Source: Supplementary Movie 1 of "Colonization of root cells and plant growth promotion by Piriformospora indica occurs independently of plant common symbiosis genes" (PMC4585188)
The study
The authors ask whether the plant common symbiosis genes, needed for arbuscular mycorrhiza, play a role when the fungus Piriformospora indica colonizes roots of Lotus japonicus and Arabidopsis thaliana. They compare wild-type and mutant plants.

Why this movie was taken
It is part of a set of time lapses used to judge the vitality of root cells with and without the fungus inside. It shows wild-type (Col-0) A. thaliana roots inoculated with P. indica spores; the methods give 4 days after inoculation for this type of imaging. Single-panel confocal view. Red: FM4-64, a lipophilic dye staining plant membranes. Green: WGA-AF488, which labels fungal cell walls; hyphae outside the root cells stain, while hyphae inside stain weakly or not at all, probably because the dye reaches them poorly. Grey appears to be transmitted light. The white arrowhead marks an unstained hypha inside a root cell. Scale bar 10 µm. 12 frames; the frame interval is not stated for this movie.

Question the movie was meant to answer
What does the red-stained material inside the root cells do over time, and how do the colonized cell and its neighbours compare?

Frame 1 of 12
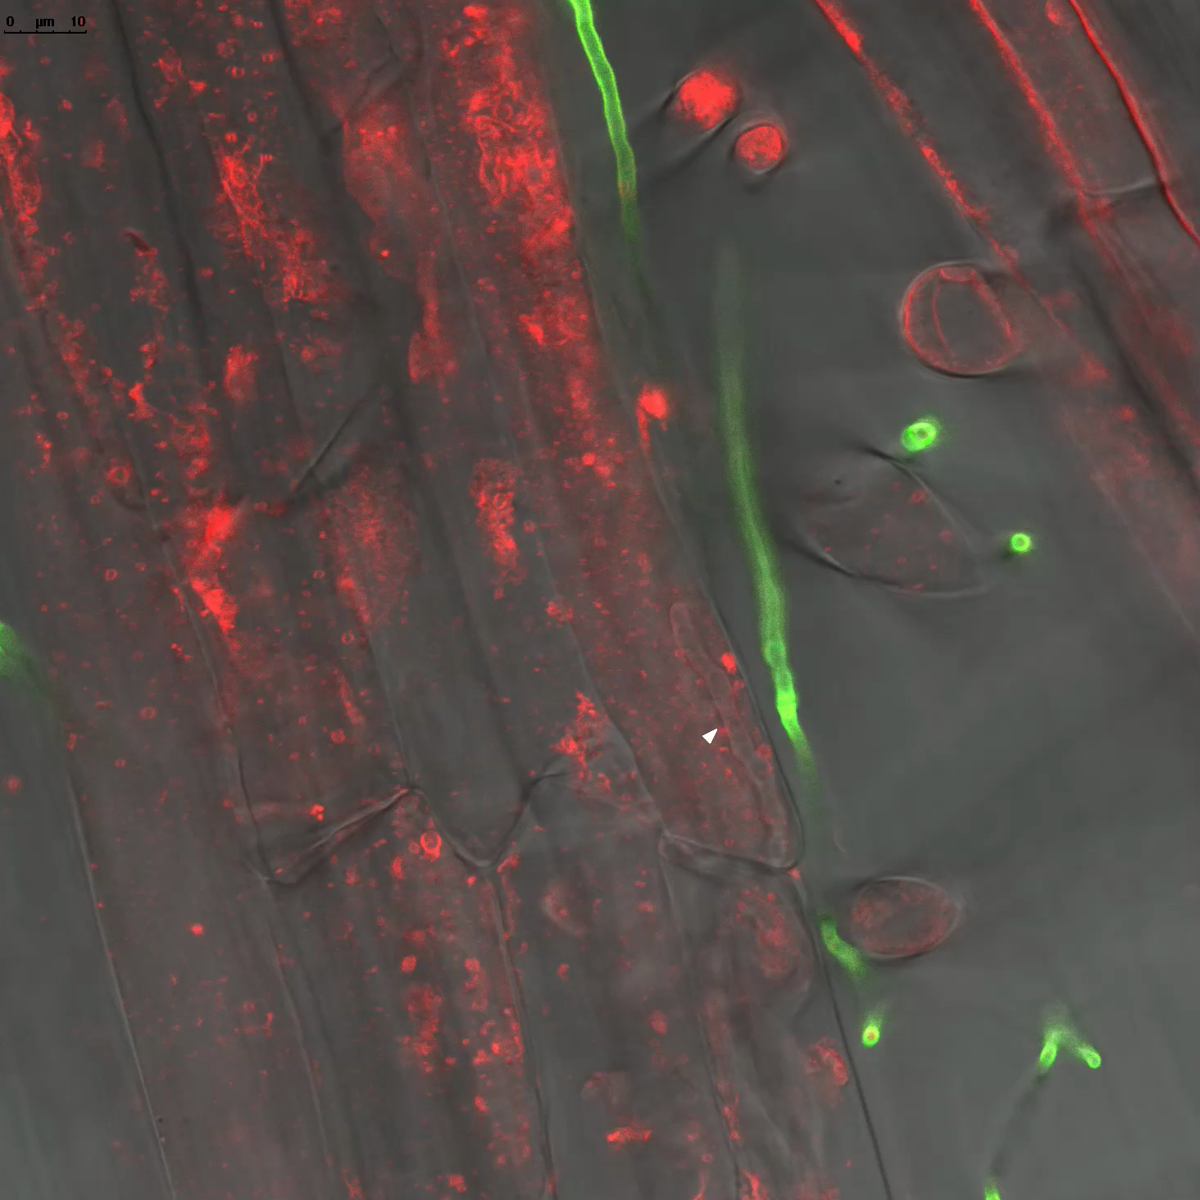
These are elongated surface cells of an Arabidopsis root, each normally a thin layer of cytoplasm pressed between the wall and a large central vacuole. In living cells, myosins moving along actin bundles carry organelles through this layer, and FM4-64 enters from the plasma membrane by endocytosis, reaching endosomes and later the vacuolar membrane. Streaming and organized membranes therefore report vitality, which matters because P. indica is thought from other work to grow at times in dying or dead root cells.

Much of the dye is already inside the cells, as puncta, small rings and net-like patches, consistent with endosomes, small vacuoles and folded membrane sheets in cortical cytoplasm. Its patchiness between dark areas probably reflects where the focal plane cuts cytoplasm rather than vacuole. The fungus runs along the root surface as WGA-labelled hyphae, while the arrowed hypha lies unlabelled within the tapered end of one epidermal cell, among FM4-64-stained bodies. That colonized cell still holds discrete membrane compartments, much as its uncolonized neighbours do. The rounded profiles outside are probably root hairs cut across.

Structure alone cannot prove life, since a dead cell can retain stained membranes; whether these bodies travel directionally, merely jiggle or stay still is what the next frames must show.

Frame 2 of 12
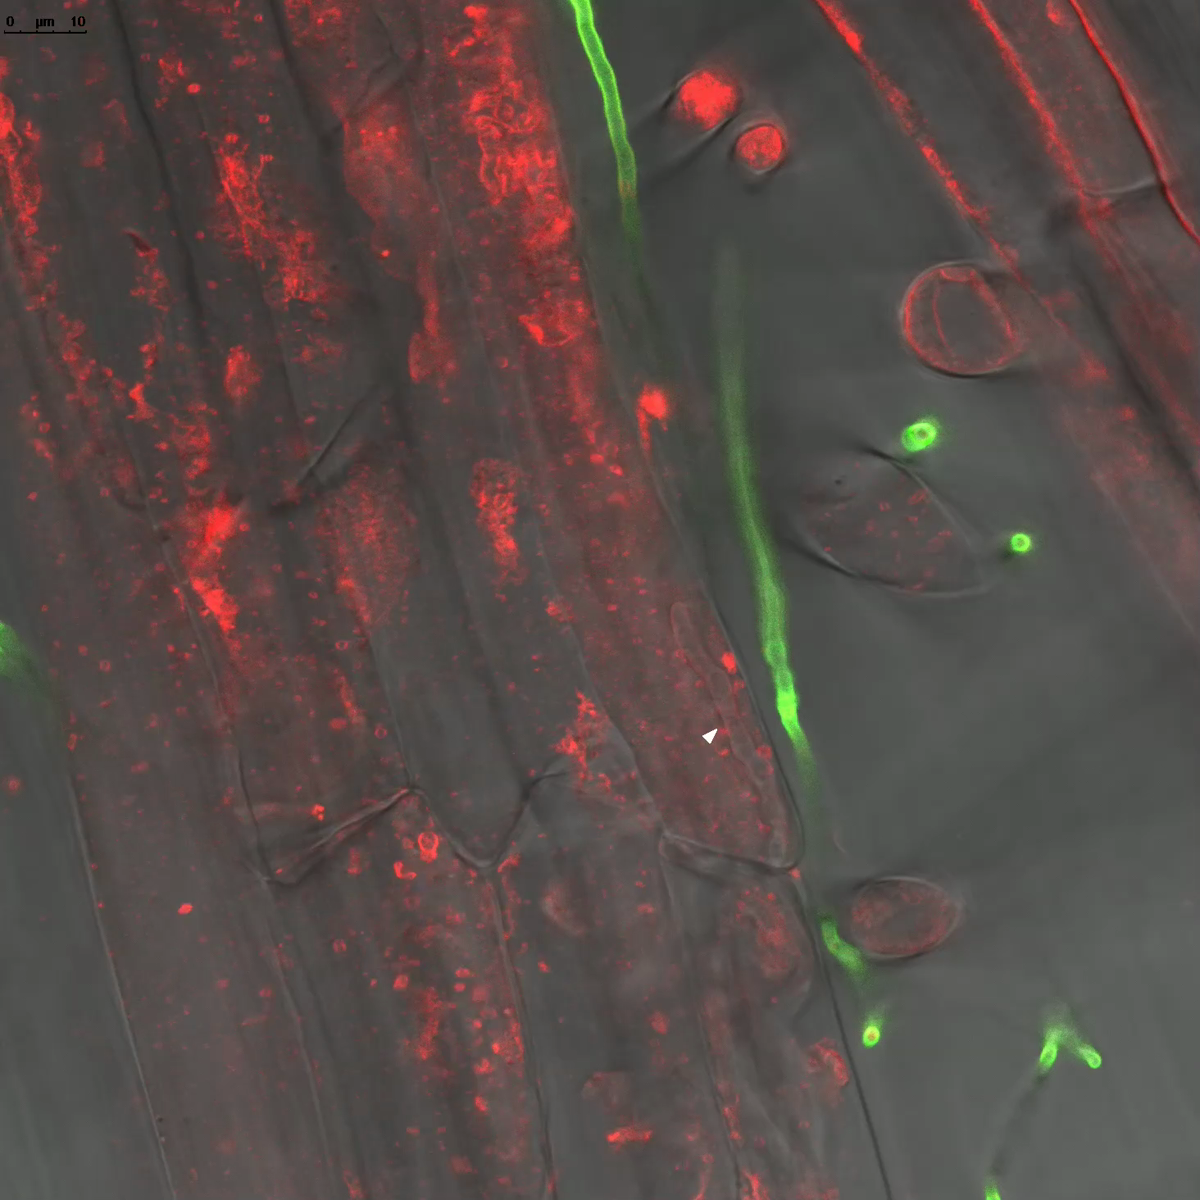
Small membrane compartments in the root cells are moving while the larger membrane masses hold their place, as expected if organelles are carried through the thin cortical cytoplasm past more anchored material. Walls and hyphae stay put, so this is not drift of the root. In an uncolonized cell, an isolated FM4-64-stained body shifts by about 3 µm. Beneath a slanted end wall, a curved body now lies next to a large ring, probably a small vacuole or swollen endosome, that has barely moved. Many fine puncta are redistributed, whereas the dense patches, probably thicker cytoplasm or folded membrane, keep their outlines.

The colonized cell behaves in both ways too. Farther up from the hypha, puncta rearrange and an arched membrane nearly 3 µm wide lies where only puncta were evident, while a broad looped patch beyond it is unchanged. Along both flanks of the hypha, the brightest body and several smaller ones stay in place. This favours living cytoplasm in both cells, but a single step cannot separate myosin-driven transport from passive jiggling.

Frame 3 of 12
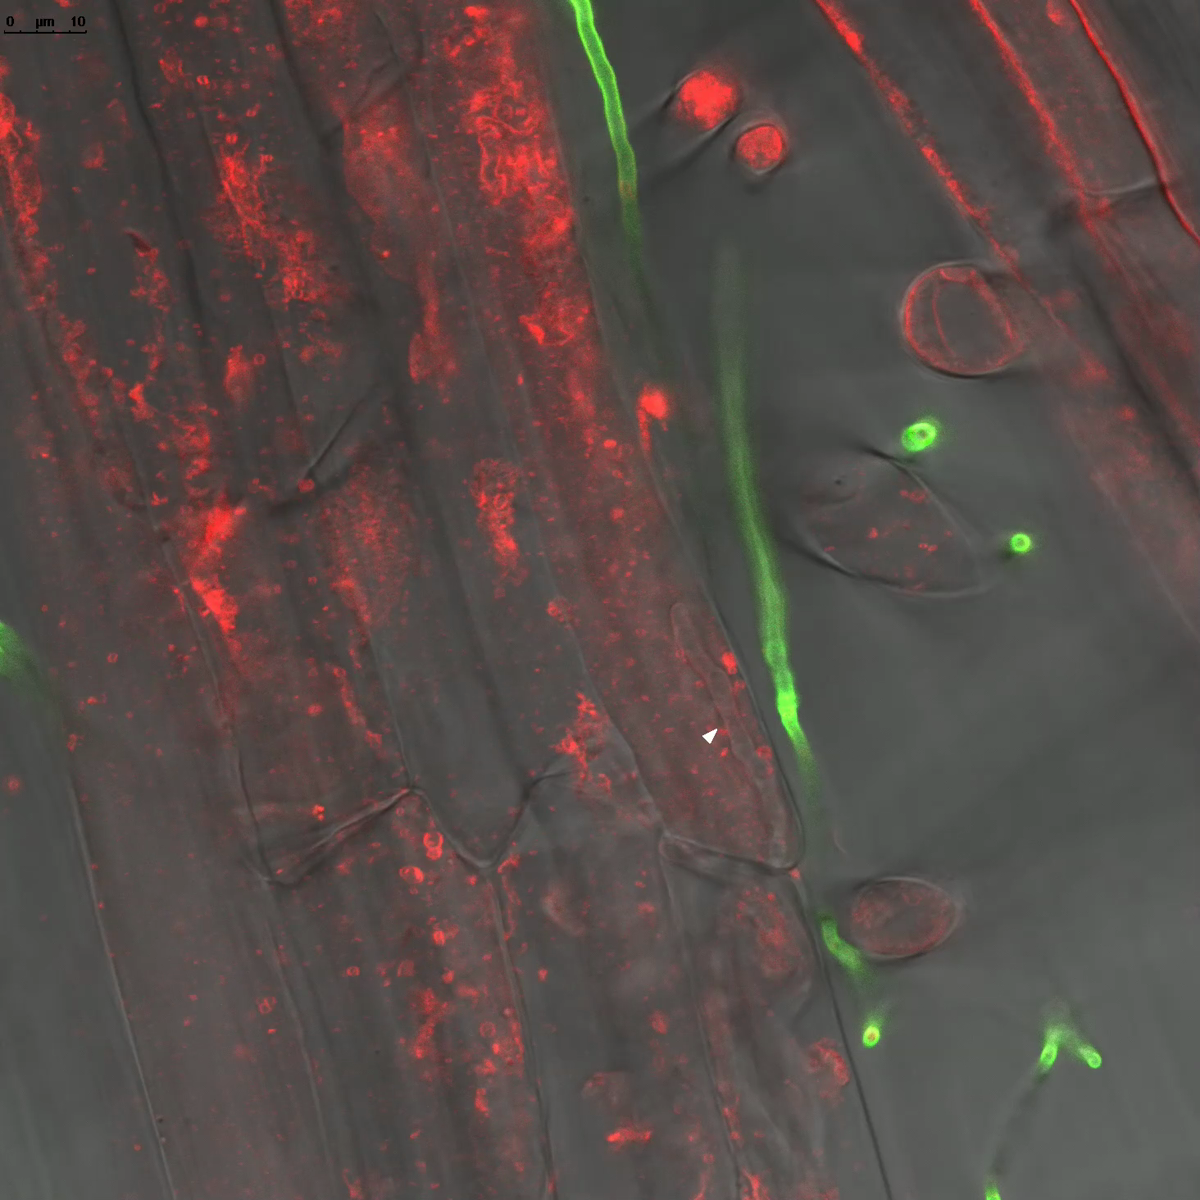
The root cells keep redistributing their small membranes around structures that stay. Above the slanted end wall of an uncolonized cell, a lengthwise FM4-64-labelled strand about 6 µm long, already there in the earlier frames, now reaches about 10 µm because a ring lies against its lower end. That ring probably moved about 1.5 µm to get there. The strand is probably cytoplasm or membrane along a line where actin cables usually run. A bright body beside the strand now lies about 3 µm from its last position, if it is the same one. Beneath the wall, the curved body looks like a nearly closed ring, while its larger neighbour barely moves. The isolated body that shifted earlier is gone from its place, with only a blurred spot about 2 µm away, so it has probably sunk out of focus.

In the colonized cell, puncta again change position and the arched membrane farther up is replaced by a compact body about 2 µm wide, either rounded up or turned. The bodies beside the hypha remain in place. Puncta in a probable root-hair profile rearrange too. Mobility thus persists in colonized and uncolonized cells alike, favouring living cytoplasm, but no sustained directional transport can be shown.

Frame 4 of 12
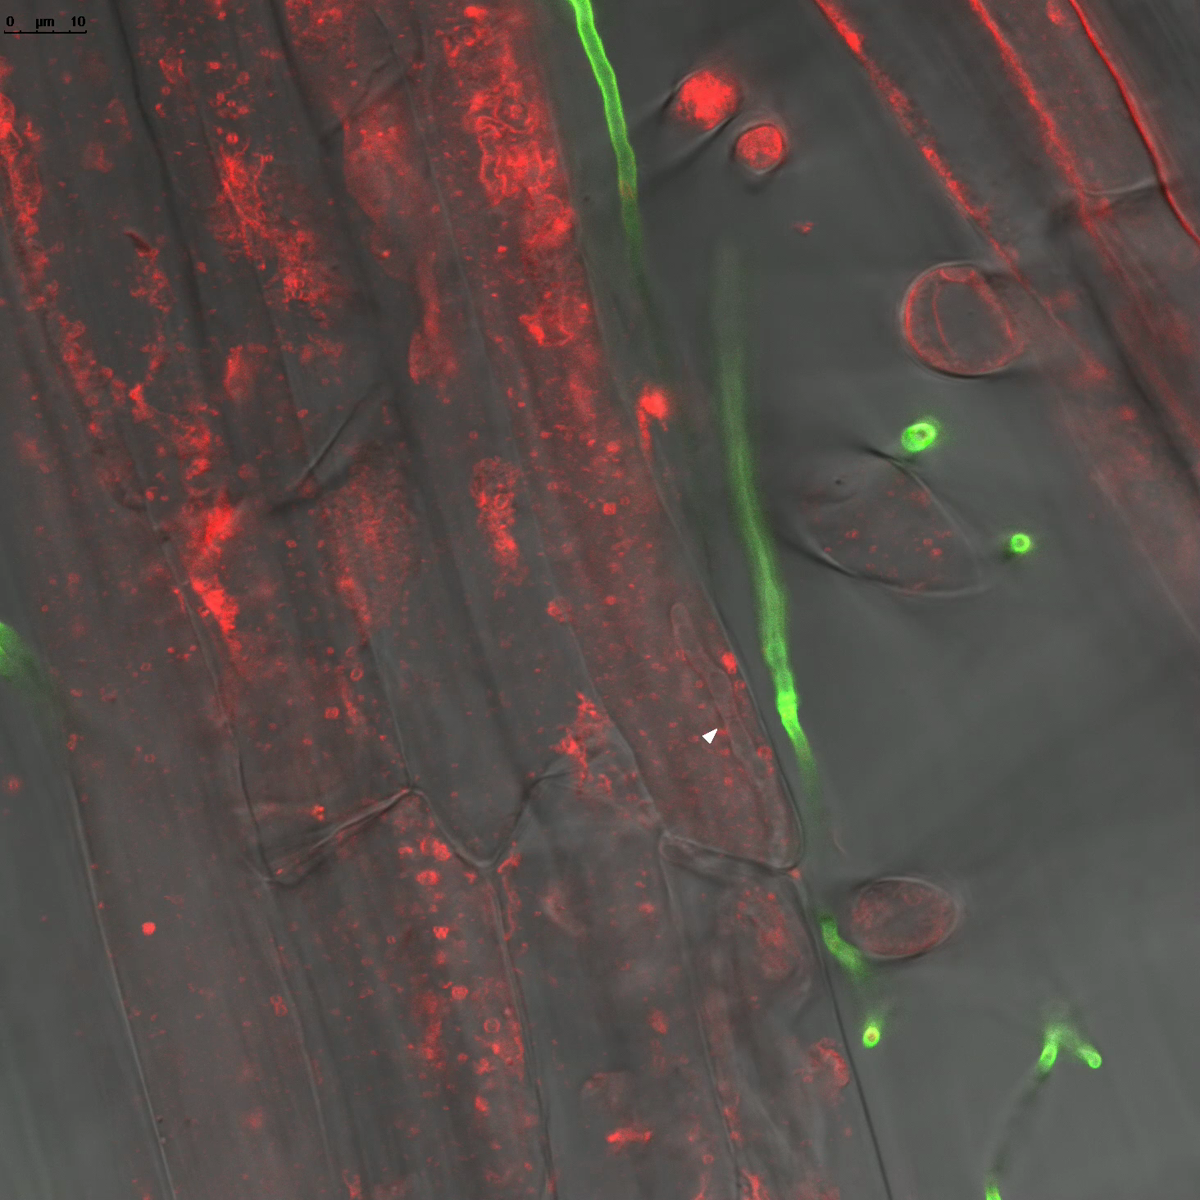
The uncolonized cells continue to remix their small compartments, now including one that had seemed anchored. The lengthwise strand above the slanted end wall is back to about 6 µm because the ring at its lower end has left, while the strand itself stays, so it behaves as a lasting structure that compartments visit. The bright body beside it has shifted by about 2.5 µm toward it. Beneath the wall, the large ring that had barely moved is replaced by a cluster of smaller profiles, and a ring sits about 2 µm from where the curved body was. Displacement and tilting explain this as well as fission or fusion would.

A bright body nearly 2 µm wide appears in a sparsely stained neighbouring cell where none was visible, so it arrived from elsewhere or from another depth. Some bodies have toothed outlines, probably because they moved during the scan.

In the colonized cell, puncta are redistributed too, and the compact body farther up moves only about 1 µm and shows a ring outline. The bodies beside the hypha and the dense patches elsewhere stay put. Both cells remain dynamic, but directed transport is still unproven.

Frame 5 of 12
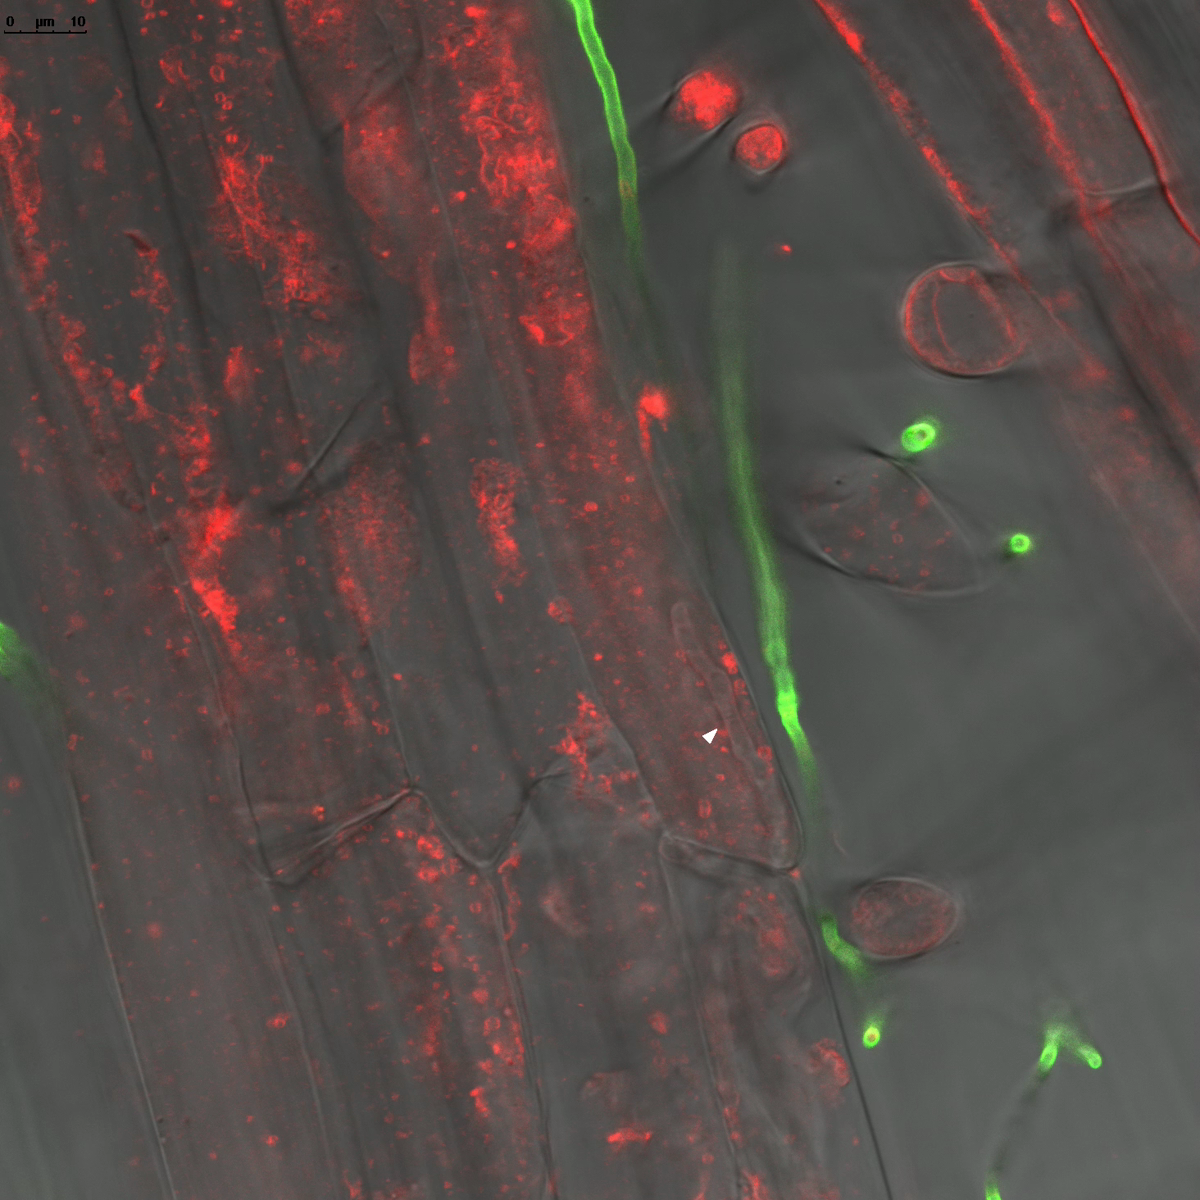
Small membrane compartments keep turning over in the cortical cytoplasm on both sides of the comparison. In the colonized cell, an elongated FM4-64-outlined ring about 2 µm long now lies near the tapered end, a few micrometres from the hypha, where only fine puncta were visible. It probably arrived from elsewhere or from another depth. The brightest body beside the hypha remains held.

In the uncolonized cells, the rings below the slanted end wall are replaced by tighter clusters against the wall and further along the cell. The bright body that had appeared in the sparsely stained cell has dimmed and blurred about 1 µm from where it was. It is probably sinking out of the focal plane, a reminder that a body can vanish here without travelling far. The dense patches keep their outlines.

One caution comes from outside the cells: a stained particle among the hairs appears about 3.5 µm from its last position, if it is the same one. Unanchored material can therefore move this far without myosin, so step size alone cannot prove active transport.

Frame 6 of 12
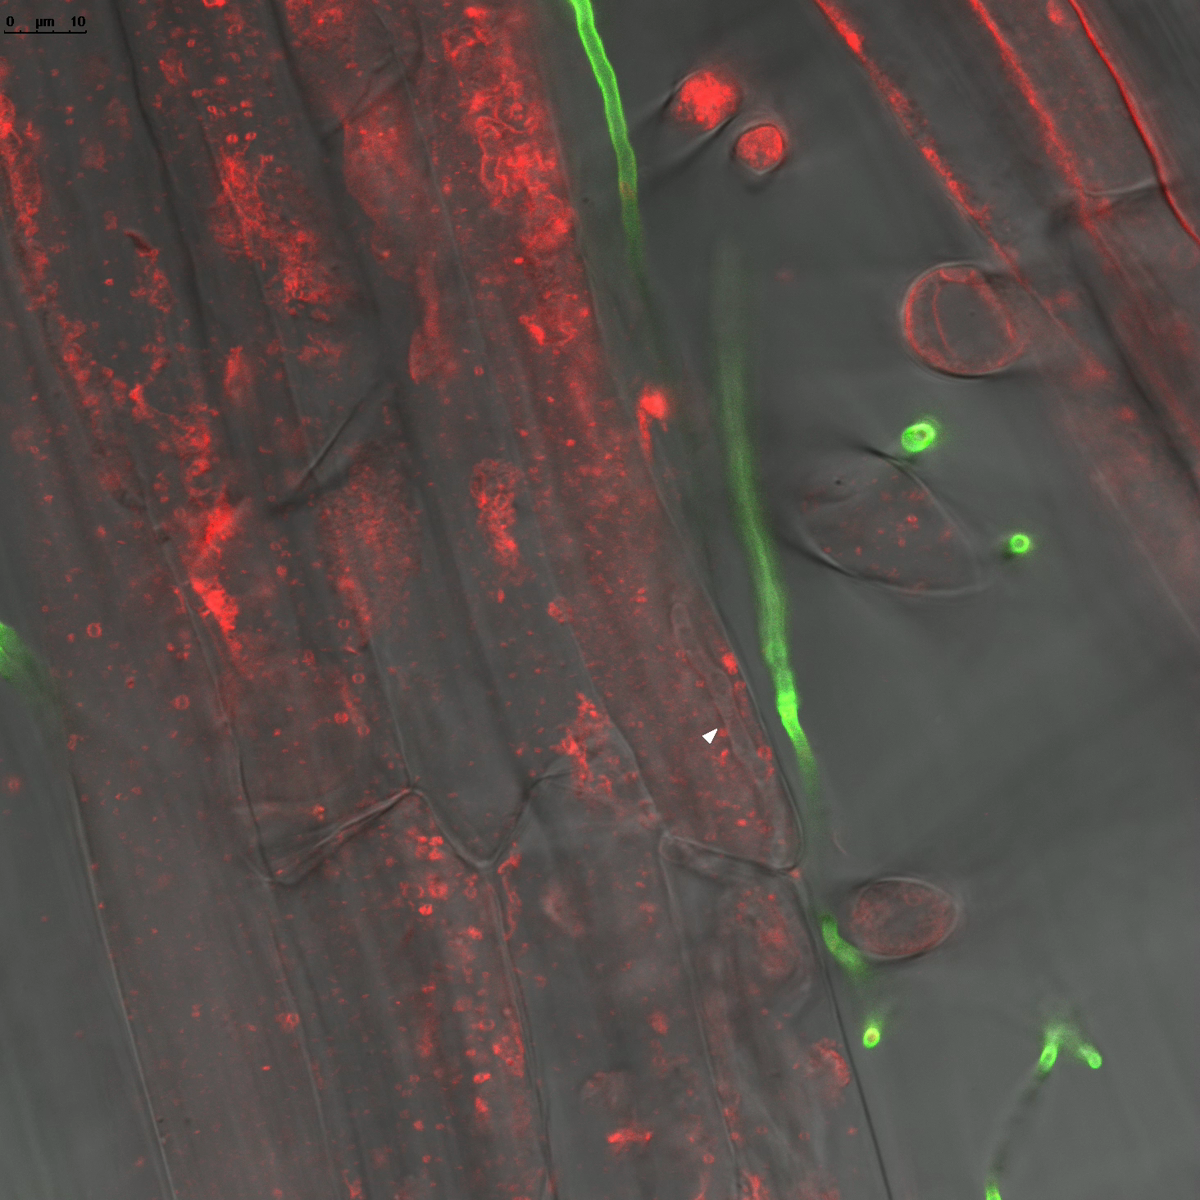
The uncolonized cells are still exchanging small compartments through their thin cortical cytoplasm. In the large, sparsely stained cell alongside the slanted end wall, two sharp FM4-64-outlined rings about 2 µm wide now lie where there were only smaller or blurred bodies. They are probably small vacuoles or swollen endosomes that moved in or rose into focus, since the walls and dense patches look the same. Above the slanted wall, rings of similar kind were already present and have mostly shifted by about 1–2 µm. One now touches the lower end of the lengthwise strand, and the bright body beside the strand has come up against it. Below the wall, the tight clusters have given way to more separate rings, while a membrane fold along the side wall holds its place.

In the colonized cell, the elongated ring near the tapered end is gone, leaving scattered puncta, and the compact body farther up has left its place beside a looped patch that has not changed. The bodies beside the hypha remain fixed. Both cells thus combine mobile and anchored membranes, which fits living cytoplasm, though these exchanges still show no consistent direction.

